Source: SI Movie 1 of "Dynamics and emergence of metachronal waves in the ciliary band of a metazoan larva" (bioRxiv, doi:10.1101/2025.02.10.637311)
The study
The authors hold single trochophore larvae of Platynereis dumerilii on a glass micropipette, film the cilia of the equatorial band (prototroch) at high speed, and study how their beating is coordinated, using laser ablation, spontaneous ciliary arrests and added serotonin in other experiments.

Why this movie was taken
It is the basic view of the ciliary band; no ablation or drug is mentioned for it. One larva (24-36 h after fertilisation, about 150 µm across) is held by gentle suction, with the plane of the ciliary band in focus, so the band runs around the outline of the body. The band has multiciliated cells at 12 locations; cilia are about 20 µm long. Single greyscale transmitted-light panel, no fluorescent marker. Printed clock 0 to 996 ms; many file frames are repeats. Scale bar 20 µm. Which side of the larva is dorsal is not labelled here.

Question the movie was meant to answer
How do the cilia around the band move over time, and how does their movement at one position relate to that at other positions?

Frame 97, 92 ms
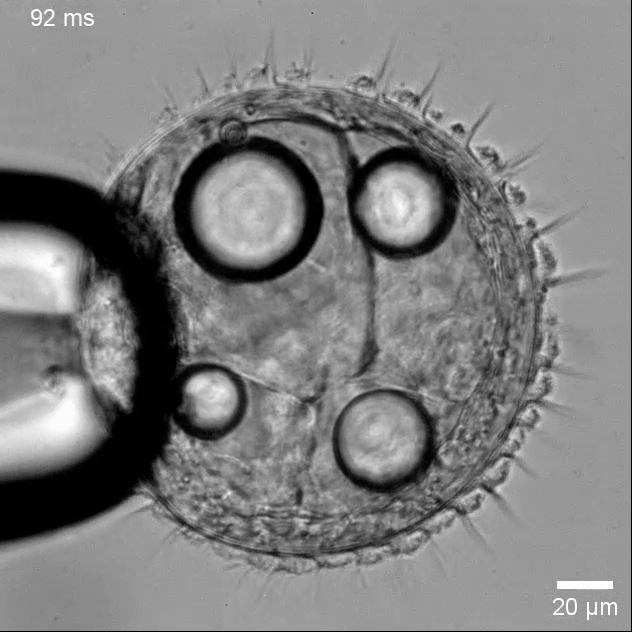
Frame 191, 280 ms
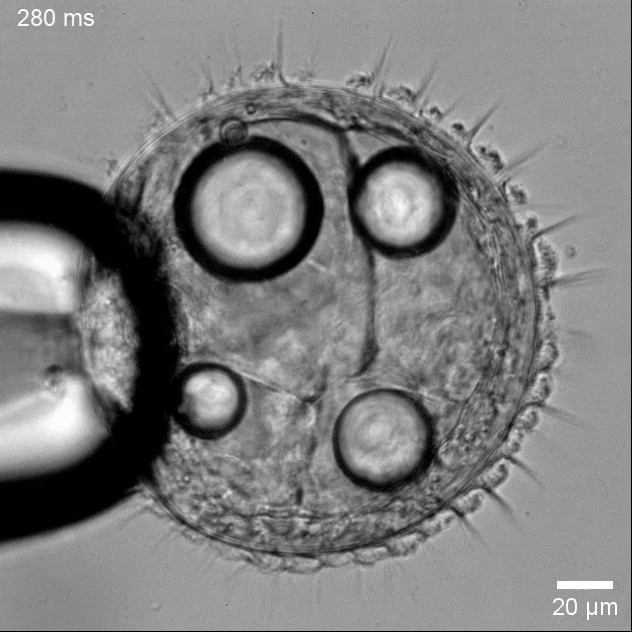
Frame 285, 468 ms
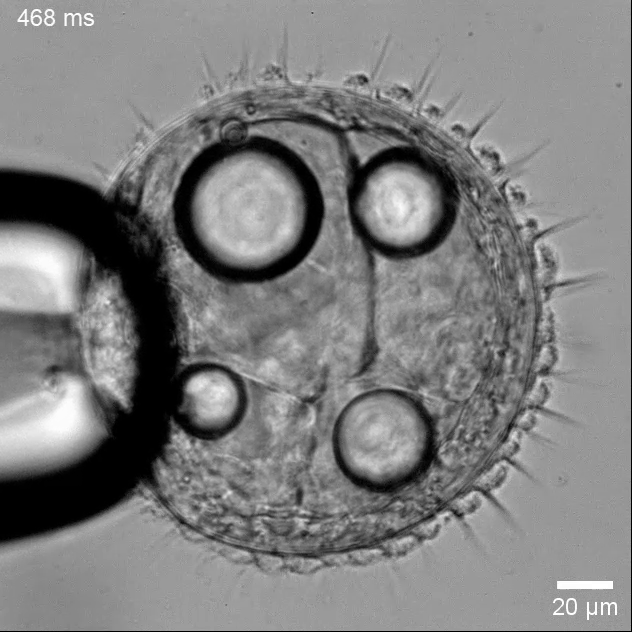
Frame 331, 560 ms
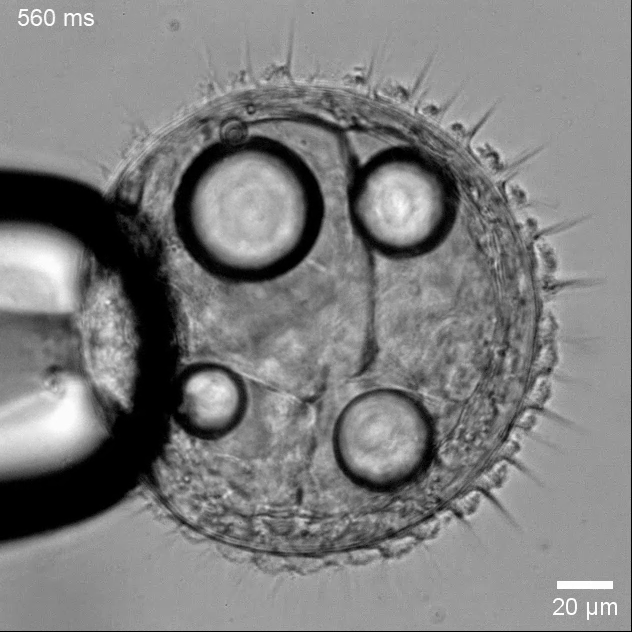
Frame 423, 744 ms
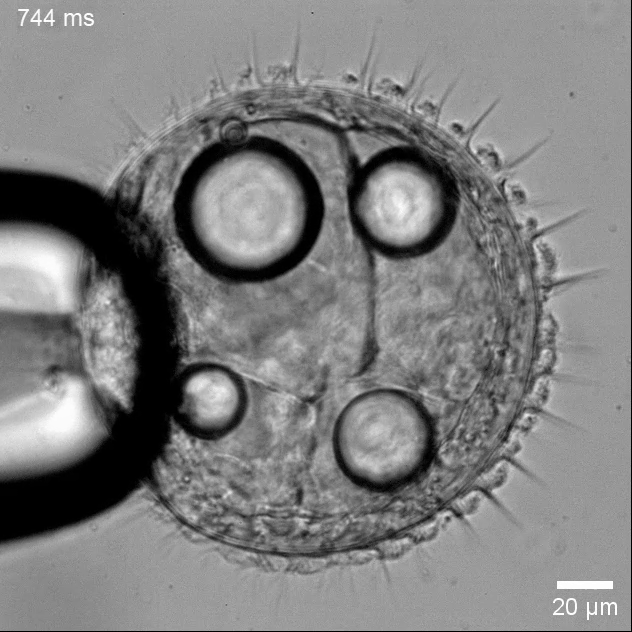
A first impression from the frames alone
The phase slip seems to leave beat timing almost unmodulated. Weakly coupled oscillators close to locking should speed up and slow down as their relative phase passes through a cycle. The slow stretch passed through more than one full slip, yet the notes found its beats about every 99 ms with little scatter. If this holds, flow from the neighbour has almost no effect on its timing, although the cilia stand only micrometres apart. That would set an upper limit on coupling between cells.

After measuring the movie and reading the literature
Neighbouring ciliated cells barely disturb each other's beat
In one worm larva, two adjacent ciliated cells beating at 10.1 and 11.6 strokes per second drift past each other by one and a half cycles with no detectable effect on their rhythm, which rules out a mutual influence above about 2% of the beat rate but not a smaller one; the paper already reports that such neighbours do not lock.

The prototroch is a ring of large multiciliated cells, each carrying its own travelling wave. The reader saw a slow stretch slip past its faster neighbour while keeping steady time, and inferred that the neighbour's flow hardly touches it.

The first limit is record length. One second gives 1.5 slips. When I added known modulation to this pair, 0.1 Hz was detected in 58% of trials, 0.15 Hz in 75% and 0.25 Hz in all. So only an effect above 0.25 Hz, about 2.3% of beat rate, is firmly excluded.

I unwrapped the ring and fitted one beat phase per cell. The slow stretch is a single cell at 10.13 Hz; its neighbour beats at 11.60 Hz, with a sharp step at the boundary. Frames are distinct every 2 ms. The slow cell's periods run from 95.7 to 103.0 ms, a scatter like that of seven other cells. The coupling fit gives 0.10 Hz, where noise alone reaches 0.101.

Some measurements speak for a small effect. The slow cell's component at the slip frequency, 0.11 Hz, is the largest of eight cells, and its phase turns steadily across the cell. But components as large appear at frequencies unrelated to the slip, and one slip later the cell is mostly slower at the same slip phase, as drift would give. One more boundary marginally exceeds its null with only half a slip.

Across three movies, none of eight records of intact boundaries (six boundaries, three larvae) shows modulation above null, but only two of eight could have revealed 0.25 Hz in every trial.

The observation is therefore partly confirmed: linear slip and small scatter are seen; absence of modulation is shown only down to 0.25 Hz. The interpretation is partly supported: coupling is well below the 1.47 Hz mismatch, but 'almost no effect' is untested, as is the mechanism. Cells at 10.67 and 10.73 Hz barely drift in one second, so weak pulling between near-matched cells remains possible.

The paper holds the core. Fig 1 appears to plot this larva's frequency step, and Fig 2 follows neighbours only 2% apart, with steady drift and a phase histogram called uniform over 100 s, a harder test than this film. It concedes traces of weak coupling. What remains is a rough number, about fourfold under my conversion of the Volvox value. Fitting the authors' 100 s recordings would settle whether 0.1 Hz is present.

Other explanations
1) Timing too coarse: rejected as stated, since frames are 2 ms and the estimator does not attenuate; the real limits are record length and drift. 3%. 2) Real coupling of about 0.1 Hz: for, Adler fit at the null's 95% level and largest 1.47 Hz component of 8 cells; against, equal components at non-slip frequencies, no recurrence one slip later, weaker response in the fast cell (0.045 Hz). Not excluded. 25%. 3) Coupling confined to edge cilia: sub-regions of the slow cell show no excess toward the boundary (0.141, 0.138, 0.134 Hz), but the last 3-4 deg are too dim. The steady phase turn across the cell is unexplained; similar turns at 1.2 Hz and in a neighbouring cell (c: 0.28, 0.98, 2.35) argue that it is not specific to the slip. 15%, compatible with the main explanation. 4) Influence of the slow cell's other neighbour: less than one slip, inseparable from drift.

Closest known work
Nearest: the source preprint 10.1101/2025.02.10.637311 (opened): same system and apparently same larva, neighbours do not lock, uniform phase histogram over 100 s. What is left as new is only a rough number for the coupling ceiling. PMC4113993 (passages opened), Brumley 2014: Volvox pairs, stochastic Adler fit, kappa = 0.016/L (L = spacing in flagellum lengths), near-linear drift at L above about 2, locking despite up to 10% mismatch; same analysis, different organism. My conversion gives slip modulation of about 10% of beat rate at L = 1, against an exclusion of 2.3% here (inference; geometry differs). PMC4528573 (passages opened): Volvox phase slips between locked groups. PMC9940908 (passages opened): zebrafish nose, stable frequency patches, possible coherence across cells. Search hits only, not opened: PMC3973360, PMC5531833.

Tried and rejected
My first limit of 0.14 Hz was withdrawn: the power test gives 75% detection at 0.15 Hz. Phase fits carried a ripple at each cell's own beat frequency (template gauge), removed before testing. The dimmest cell near the pipette (explained variance 0.31) gave noisy phases; its boundary has 25% power at 0.25 Hz and is counted but uninformative. Sideband lines could not separate modulation from noise: inside the slow cell the 8.66 Hz mirror line is as strong as the 11.60 Hz line. Modulation fits with well under one slip are meaningless. Movie 2 has phase disturbances near 3 and 4 s, and early after ablation, in all its cells. Its boundaries before and after ablation are repeats, not independent. In Movie 3 one region had no usable pixels, and a boundary with an ablated gap was left out of the count; 20 Hz sampling aliases absolute frequency, not the size of differences.

